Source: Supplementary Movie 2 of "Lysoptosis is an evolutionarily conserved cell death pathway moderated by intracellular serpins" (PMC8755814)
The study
The authors study cell death and lysosomes in worms, mouse cells and human cell lines, and test the role of protease inhibitors found inside cells (serpins). Here they use epithelial cells grown out from pieces of fetal mouse intestine (fetal intestinal explant cultures).

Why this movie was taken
It is one of four live confocal movies comparing cultures from normal mice and mice lacking the serpin gene mSerpinb3a, in undiluted (100%) or diluted (25%, hypotonic) phosphate-buffered saline (DPBS). This one shows knockout (mSerpinb3a-/-) cells in 100% DPBS, the condition without hypotonic stress. Red is a 10 kDa dextran coupled to TMR, loaded into the cells beforehand and chased for at least 4 h to label endosomes and lysosomes. Green is Sytox Green, a dye that stains nuclei once the plasma membrane is permeable. Single panel, with no clock or scale bar visible in the frames supplied. The figure legend gives one z-series every 2 min for 1 h, which fits the 31 frames.

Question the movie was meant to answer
Over an hour in undiluted buffer, what happens to the lysosomal label and to plasma membrane permeability in cells lacking mSerpinb3a?

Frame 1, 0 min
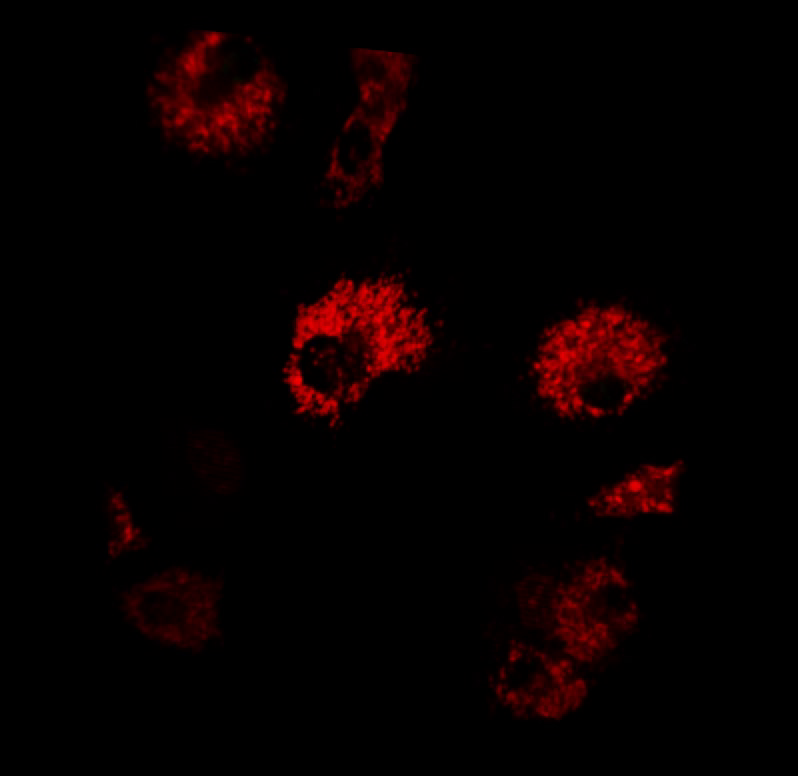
These are epithelial cells from fetal mouse intestine, at rest in iso-osmotic buffer with their lysosomes loaded and no sign of plasma membrane rupture. They took up TMR-dextran by endocytosis, and during the chase it passed into late endosomes and lysosomes, where mammalian enzymes cannot digest it. The lysosomal membrane normally holds in both the dextran and proteases such as the cathepsins. Intracellular serpins related to mSerpinb3a are known to inhibit proteases that escape into the cytosol [PMC8755728]; these cells lack that safeguard. The movie asks whether its loss alone, without hypotonic swelling, lets lysosomes fail or cells die. Leaking lysosomes should turn puncta into a haze that also enters the nucleus, since 10 kDa dextran can pass nuclear pores; a permeable plasma membrane would let Sytox Green stain the DNA.

At this point the best-loaded cells pack dextran into dense puncta around dark nuclei, so most of the label is still enclosed. The few spots over the nucleus of the central cell are probably vesicles above or below it. No nucleus shows the bright Sytox of a dead cell; the upper-left and right-hand nuclei carry only a trace in small spots, a few percent of the signal in dead nuclei of the hypotonic knockout movie. Dextran content varies widely between cells, probably through unequal uptake; in the faintest, more diffuse cells, early leakage cannot be excluded from one frame.

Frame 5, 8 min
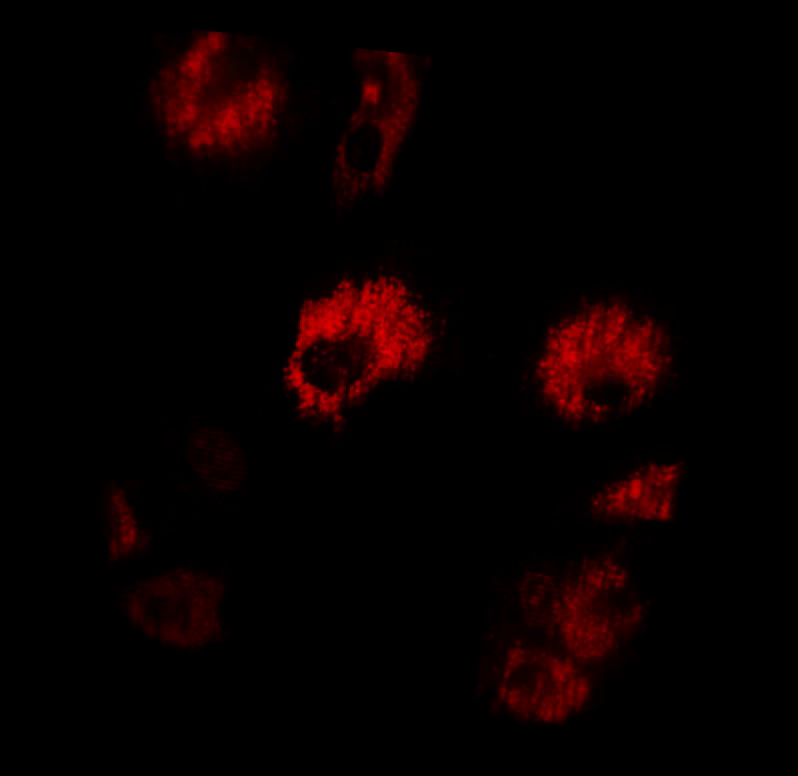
The knockout cells still hold most of their dextran in puncta, and no plasma membrane has opened to Sytox, so eight minutes in iso-osmotic buffer has not triggered outright lysosomal or cell rupture. Small changes have nonetheless begun. By 6 min the nuclei of the upper-left cell and of the lowest cell, black at the start, carry a faint haze. The faint, nucleus-sized oval near the central cell is about half again as bright by 8 min. A little dextran entering nuclei would do this, but so would out-of-focus light from vesicles above or below.

At 8 min the puncta smear in every cell at once and along the same direction, which points to movement or focus during that z-series rather than leakage. The nuclei of the central, right-hand and elongated cells remain dark, whereas dextran free in their cytosol should enter them.

The elongated cell also rearranges its lysosomes: by 4 min vesicles gather into a compact bright cluster on one side of the nucleus and remain there, while fewer are left at the narrow end on the other side. The cell body shifts slightly relative to its neighbours. Motor-driven transport along microtubules probably moves them, though fusion or a change of optical section could look similar.

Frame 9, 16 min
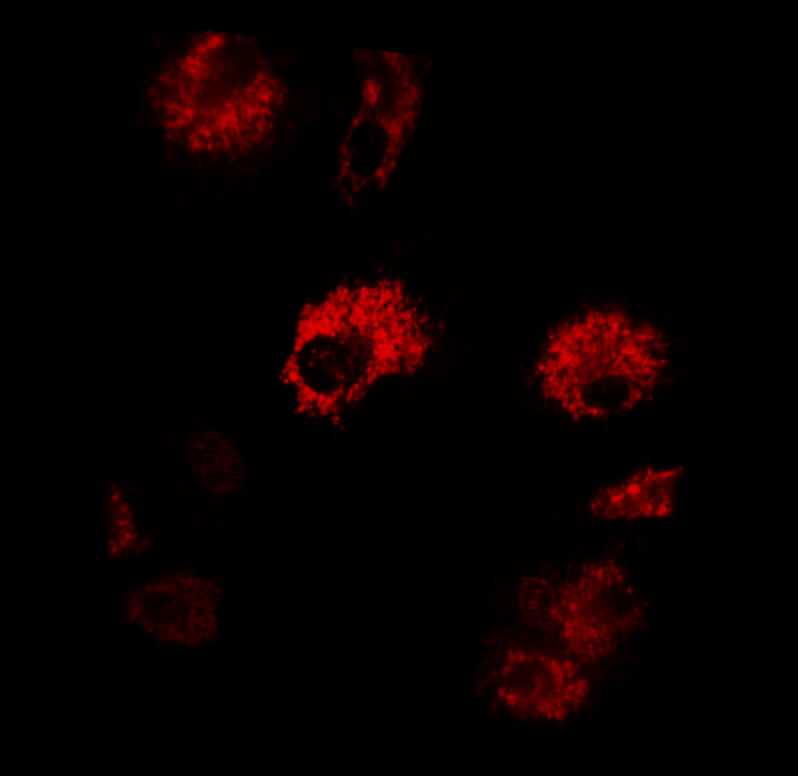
The knockout cells keep most lysosomes intact through 16 min, and no nucleus gains a bright Sytox signal, so neither membrane is failing outright. The dextran returns to sharp puncta in every well-loaded cell by 10 min. Dextran spilled into the cytosol could not be repackaged so quickly, so the 8 min smear was motion or focus.

The haze that began earlier does not go away with the smear. The lowest cell's nucleus and the upper-left cell's nucleus are hazier at 16 min than at 6 min, though the puncta around them persist. The central and elongated nuclei stay essentially dark and the right-hand one nearly so, so cells in the same field differ. A slow, partial leak in the hazier cells is one explanation; vesicles out of focus over their nuclei are another.

The elongated cell keeps its cluster beside the nucleus, but label beyond the nucleus at its narrow end has fallen from roughly 12% to 4% of the cell's total since the start, probably as vesicles are carried inward or leave the optical section. A few faint puncta lie beyond the central cell's dense mass, probably in its thin, spread margin.

The faint oval, possibly a nucleus holding dextran, has nearly doubled in brightness since filming began, so whatever fills it is still increasing.

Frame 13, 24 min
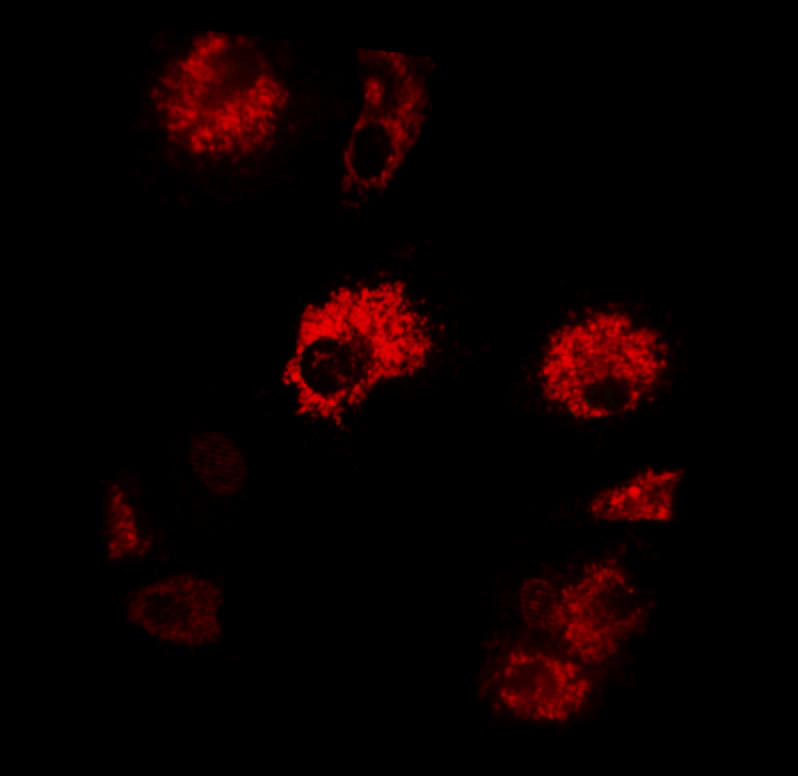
The knockout cells still keep both barriers largely intact at 24 min: most dextran remains in discrete puncta and no nucleus shows a dead cell's Sytox signal. But their dextran signal is changing. Across the field it has risen by almost a fifth since 16 min, and nuclear haze deepens with it, most in the lowest and upper-left cells and now measurably in the right-hand and central ones. The elongated cell's nucleus stays nearly black. Slow escape of dextran into the cytosol and nucleus could produce this, and dye packed in lysosomes may also fluoresce more strongly once diluted. Out-of-focus light could contribute, although it would have to differ between neighbouring cells. An inhibitor of escaped proteases would have more to do if some lysosomes are leaking, yet no cell dies without it here.

The elongated cell has a smoother, more continuous rim of label around its nucleus. A few vesicles still hang from its narrow end, so it is not clearly retracting that end; its bright cluster on the other side of the nucleus persists. Local vesicle transport or a small change of optical section would explain these details, since the plasma membrane is unlabelled.

The faint oval and the other faint cells also brighten, so the rise is not confined to the well-loaded cells.

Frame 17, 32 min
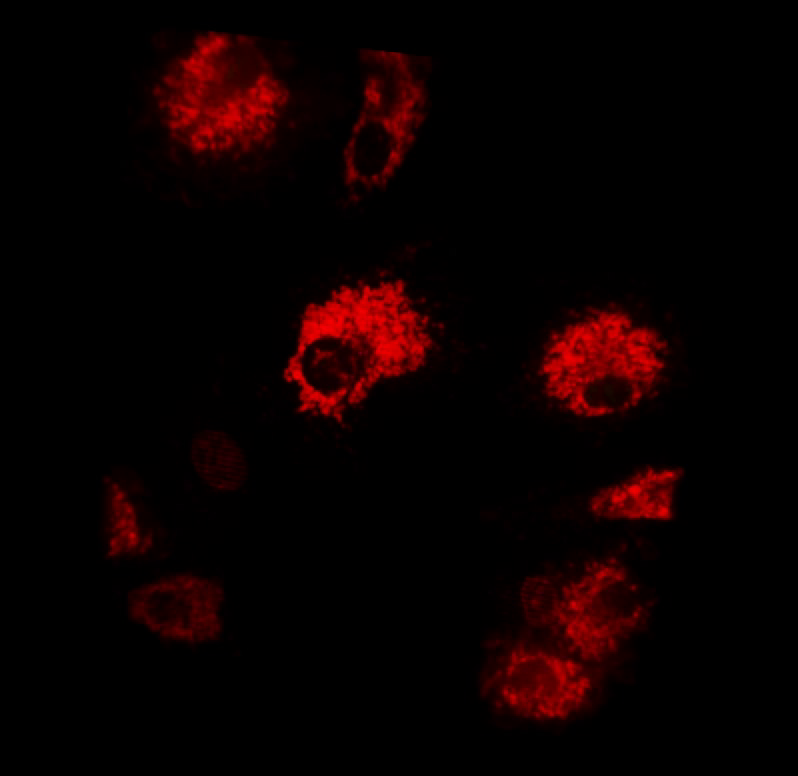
The knockout cells keep brightening from 24 to 32 min while their lysosomal puncta persist. The total dextran signal gains about a sixth, and every well-loaded cell's nucleus lightens somewhat: strongly in the lowest cell, whose nuclear outline is now hazy, less in the upper-left, central and right-hand cells, and only slightly in the elongated cell. The gaps between puncta fill in too. This fits a slow, partial escape of dextran, unequal between cells, with most still held in lysosomes; out-of-focus light remains the main alternative. No nucleus shows bright Sytox, so half an hour has not ruptured any plasma membrane.

The elongated cell keeps a few labelled vesicles at its narrow end, with no sustained retraction.

In the central cell, the label over the nucleus keeps a small forked pattern. Leaked dextran would spread through the nucleus, so the fork itself is probably a few vesicles or a tubular lysosome lying against the nuclear envelope, perhaps in a fold; the faint background around it is what lightens.

The faint oval is about as large as its neighbours' nuclei, which fits dextran inside a nucleus, though its identity is unproven. It brightens by about a tenth without the plasma membrane becoming visibly permeable.

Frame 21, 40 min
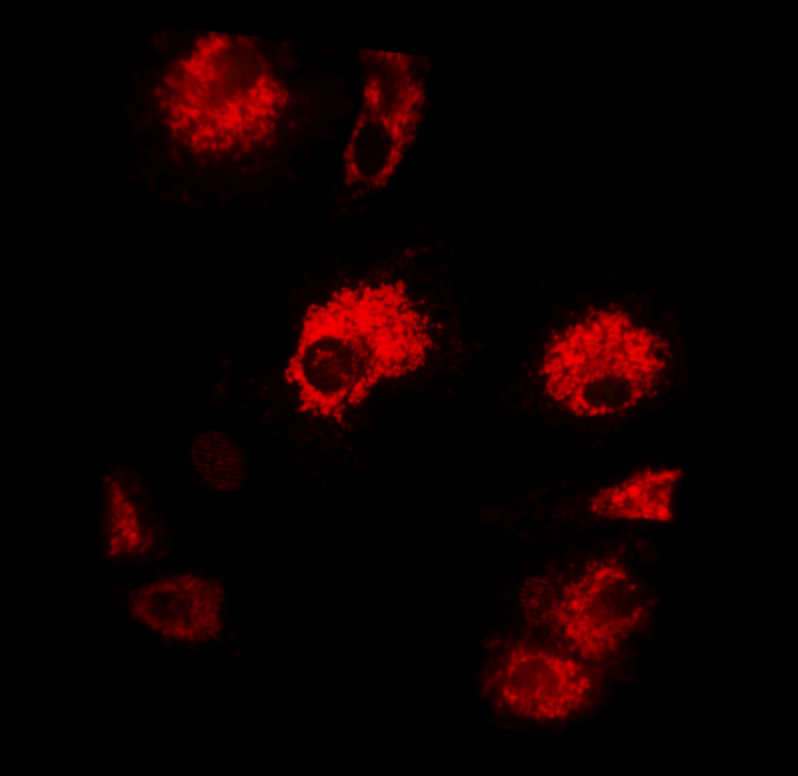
The central cell's nucleus lightens quickly in this interval: its background nearly doubles between 32 and 40 min, so the forked label stands out less. The haze is fairly even and stops sharply at the nuclear edge, as free dextran filling a nucleus would. The lowest and upper-left nuclei lighten further, the right-hand nucleus only modestly, and the elongated cell's nucleus remains the darkest. Dextran puncta persist in all of them, so any leak is partial.

Faint puncta also become clearer in the thin margins of the central cell and some neighbours, joined by a soft glow beside the central cell. The glow suits dextran spreading into thin cytoplasm; the puncta may be lysosomes moving outward or margins coming into focus. A focus drift toward the substrate would add light beneath nuclei and could contribute, but it does not easily explain an even, sharp-edged nuclear fill, or why neighbouring nuclei differ so much.

Normal cells in the same buffer develop similar nuclear haze in some cells and not others, so the change need not come from losing mSerpinb3a. No nucleus gains a dead cell's Sytox signal; a trace in the right-hand nucleus rises slightly but stays a few percent of that level.

The faint oval gains little.

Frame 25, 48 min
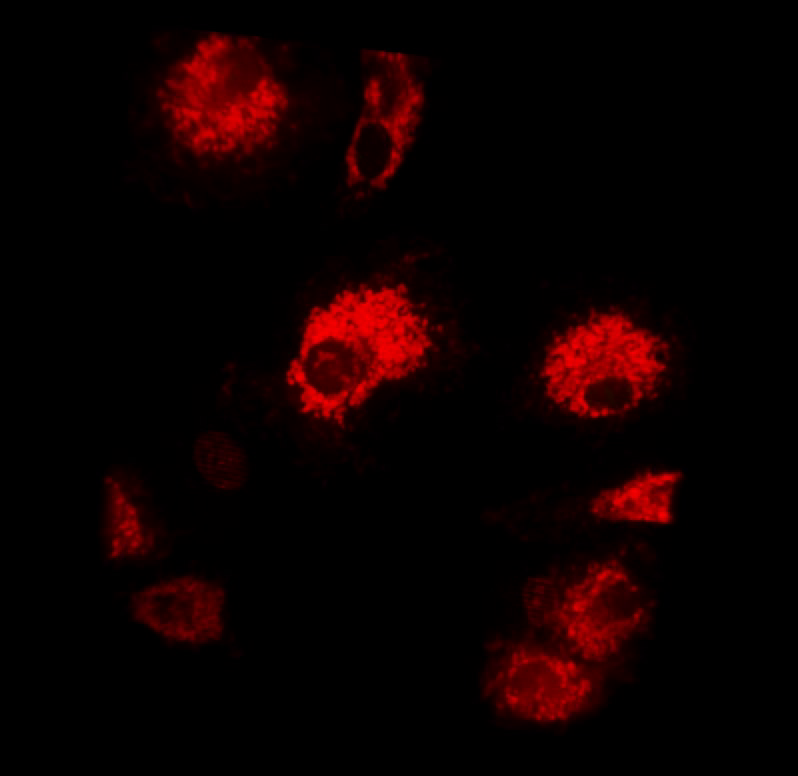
The knockout cells keep filling their nuclei with haze through 48 min, now more slowly, while most dextran stays in puncta and no nucleus becomes brightly Sytox-positive. The central cell's nucleus brightens further, by almost a third since 40 min, and its forked label is recognisable but weaker against that background. The right-hand, upper-left and elongated nuclei gain less, the elongated one remaining dark by comparison, and the lowest cell's nucleus has levelled off. The dense lysosomal mass around the central nucleus has not faded, though the gaps between its puncta have filled. A leak small compared with the lysosomal store would leave the mass bright, so its persistence does not rule leakage out.

Faint puncta and diffuse label in the central cell's thin margins become clearer still, and label shows along an extension of the wedge-shaped cell above the lower pair. Dextran in thin cytoplasm, outward-moving lysosomes and a small focus drift could each contribute.

The faint oval and the similar oval beside the lower pair of cells are essentially steady. If they are nuclei holding dextran, their plasma membranes must remain closed, because rupture should let dextran out and Sytox in.

The elongated cell keeps a few vesicles just beyond its nucleus at the narrow end, consistent with limited local movement rather than retraction.

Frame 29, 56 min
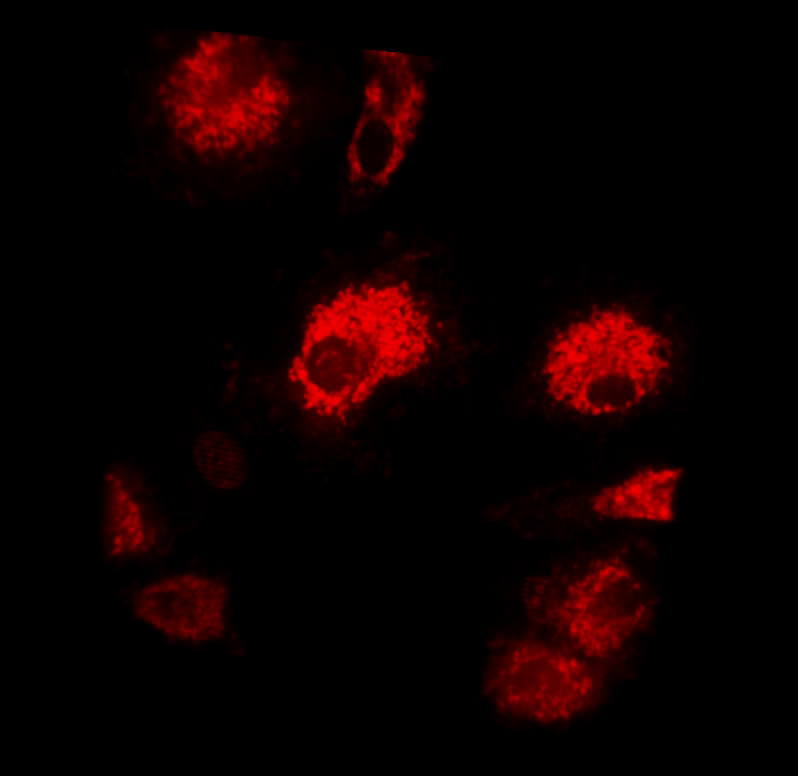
The knockout cells keep their plasma membranes closed to 56 min, nearly the full hour: no nucleus becomes brightly Sytox-positive, and even the traces in the upper-left and right-hand nuclei fade rather than build. Most dextran remains in dense puncta, so there is no wholesale lysosomal rupture. With no dead cell in view, the movie offers no internal check of bright Sytox staining.

The central cell's forked label fades into a nucleus that is now almost evenly hazy, while more faint puncta and a soft glow appear in its thin margin. The total dextran signal has nearly stopped rising. In the lowest cell the puncta dim somewhat while its nucleus stays hazy and its outline softens. Declining puncta with persisting haze are what a partial leak would produce, although focus drift could also soften this cell. The right-hand and elongated nuclei lighten only slightly and remain the darkest of the well-outlined nuclei.

If dextran has escaped, cathepsins may have too; these cells nevertheless survive the interval without mSerpinb3a. The amount may be too small to kill, other inhibitors may suffice, or the haze may not be leakage. The faint oval near the central cell is essentially unchanged.

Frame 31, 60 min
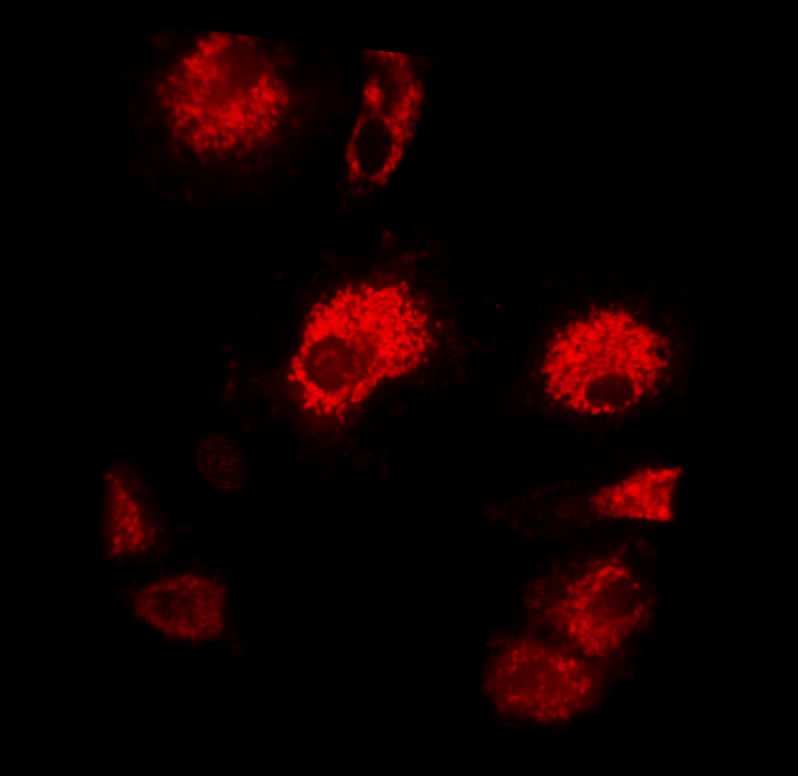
The knockout cells finish the hour alive by the Sytox test, with most dextran still packed in puncta and no nucleus brightly stained. In undiluted buffer, then, loss of mSerpinb3a alone does not cause wholesale lysosomal rupture or lytic death within 60 min. It does not show that the lysosomes are fully tight: the dextran signal ends about 80% above its starting level, and most nuclei that were dark at the start now contain haze.

The lowest cell's puncta look slightly crisper again by 60 min, so focus contributed to its softening at 56 min. Its nucleus nevertheless remains hazy, and diffuse label now reaches the cell's edge, which leaves slow leakage possible. The central cell's nucleus is evenly hazy, with its forked label almost lost. The right-hand nucleus is lighter than at the start, and the elongated cell's nucleus remains the darkest. The faint oval dims by about an eighth without gaining Sytox.

Normal cells in the same buffer show the same mixture of filled and dark nuclei without bright Sytox. The haze is therefore not specific to losing the serpin; buffer, repeated illumination of dye-loaded lysosomes, or focus could cause it. Any need for the serpin probably shows only when stress releases much more protease.

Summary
These fetal mouse intestinal epithelial cells lack mSerpinb3a, related to SERPINB3, an inhibitor of lysosomal cysteine proteases such as cathepsin L [PMC8755728]. At 0 min the well-loaded cells pack endocytosed dextran into puncta around dark nuclei. A field-wide smear at 8 min was gone by 10 min, so it was motion or focus. The elongated cell gathered vesicles into a cluster by 4 min and lost most label from its narrow end by about 16 min, without sustained retraction. Meanwhile the dextran signal rose, mainly between about 20 and 45 min, to about 80% above its start. Haze entered nuclear regions from the first minutes in the lowest and upper-left cells and mostly after 30 min in the central cell; it was weaker in the right-hand cell and least in the elongated one. Puncta persisted in all well-loaded cells. No nucleus became brightly Sytox-positive through 60 min; two carried a trace that faded.

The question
Most lysosomal label stays in puncta for the hour, and no plasma membrane becomes visibly permeable to Sytox. The movie clearly shows no wholesale lysosomal rupture or lytic death in this field (compare 0, 32 and 60 min). It does not show tight lysosomes: the growing haze in nuclei fits a slow, partial leak, with out-of-focus light as the main alternative. Normal cells in the same buffer brighten too, and three of five clear nuclei fill with haze while two stay nearly dark, so this is not evidence for an effect of losing the serpin. Knockout cells in hypotonic buffer show what failure looks like: puncta dissolve into a cell-wide haze, then nuclei turn brightly Sytox-positive, from about 22 min and in most cells by 60 min. Far fewer normal cells do so in that buffer. These are single fields, and this movie has no Sytox-positive cell as an internal control.

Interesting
1. The central nucleus ends with an almost even haze that stops at its edge, while the elongated nucleus in the same field gains little. A change in detector gain or focus alone does not easily explain that difference. Partial lysosomal leakage without death is plausible, in both genotypes, perhaps from the buffer or from repeated illumination; excited rhodamine dyes make damaging singlet oxygen [PMC11503488]. Confidence is moderate for haze, low for its cause. Galectin-3 recruitment, full z-stacks and cultures imaged only at 0 and 60 min would separate these.

2. Peripheral puncta become clearer from about 24–32 min, and more so by 48–60 min, around the central cell and in a faint extension of the wedge-shaped cell above the lower pair. Lysosomes may be moving outward, thin margins may be entering focus, or leaked dextran may be outlining them. Serum and amino-acid withdrawal draws lysosomes inward in HeLa cells [PMC4893818], so dispersal would be notable. Confidence is low; LAMP1 and membrane markers with faster imaging, in buffer and in medium, would test it.

3. A faint, nucleus-sized oval brightens about 2.5-fold by 40 min, levels off and dims slightly at 60 min, without bright Sytox. It may be a nucleus gaining dextran, or autofluorescence with a focus change. Confidence is low; unloaded controls and a live DNA dye would identify it.

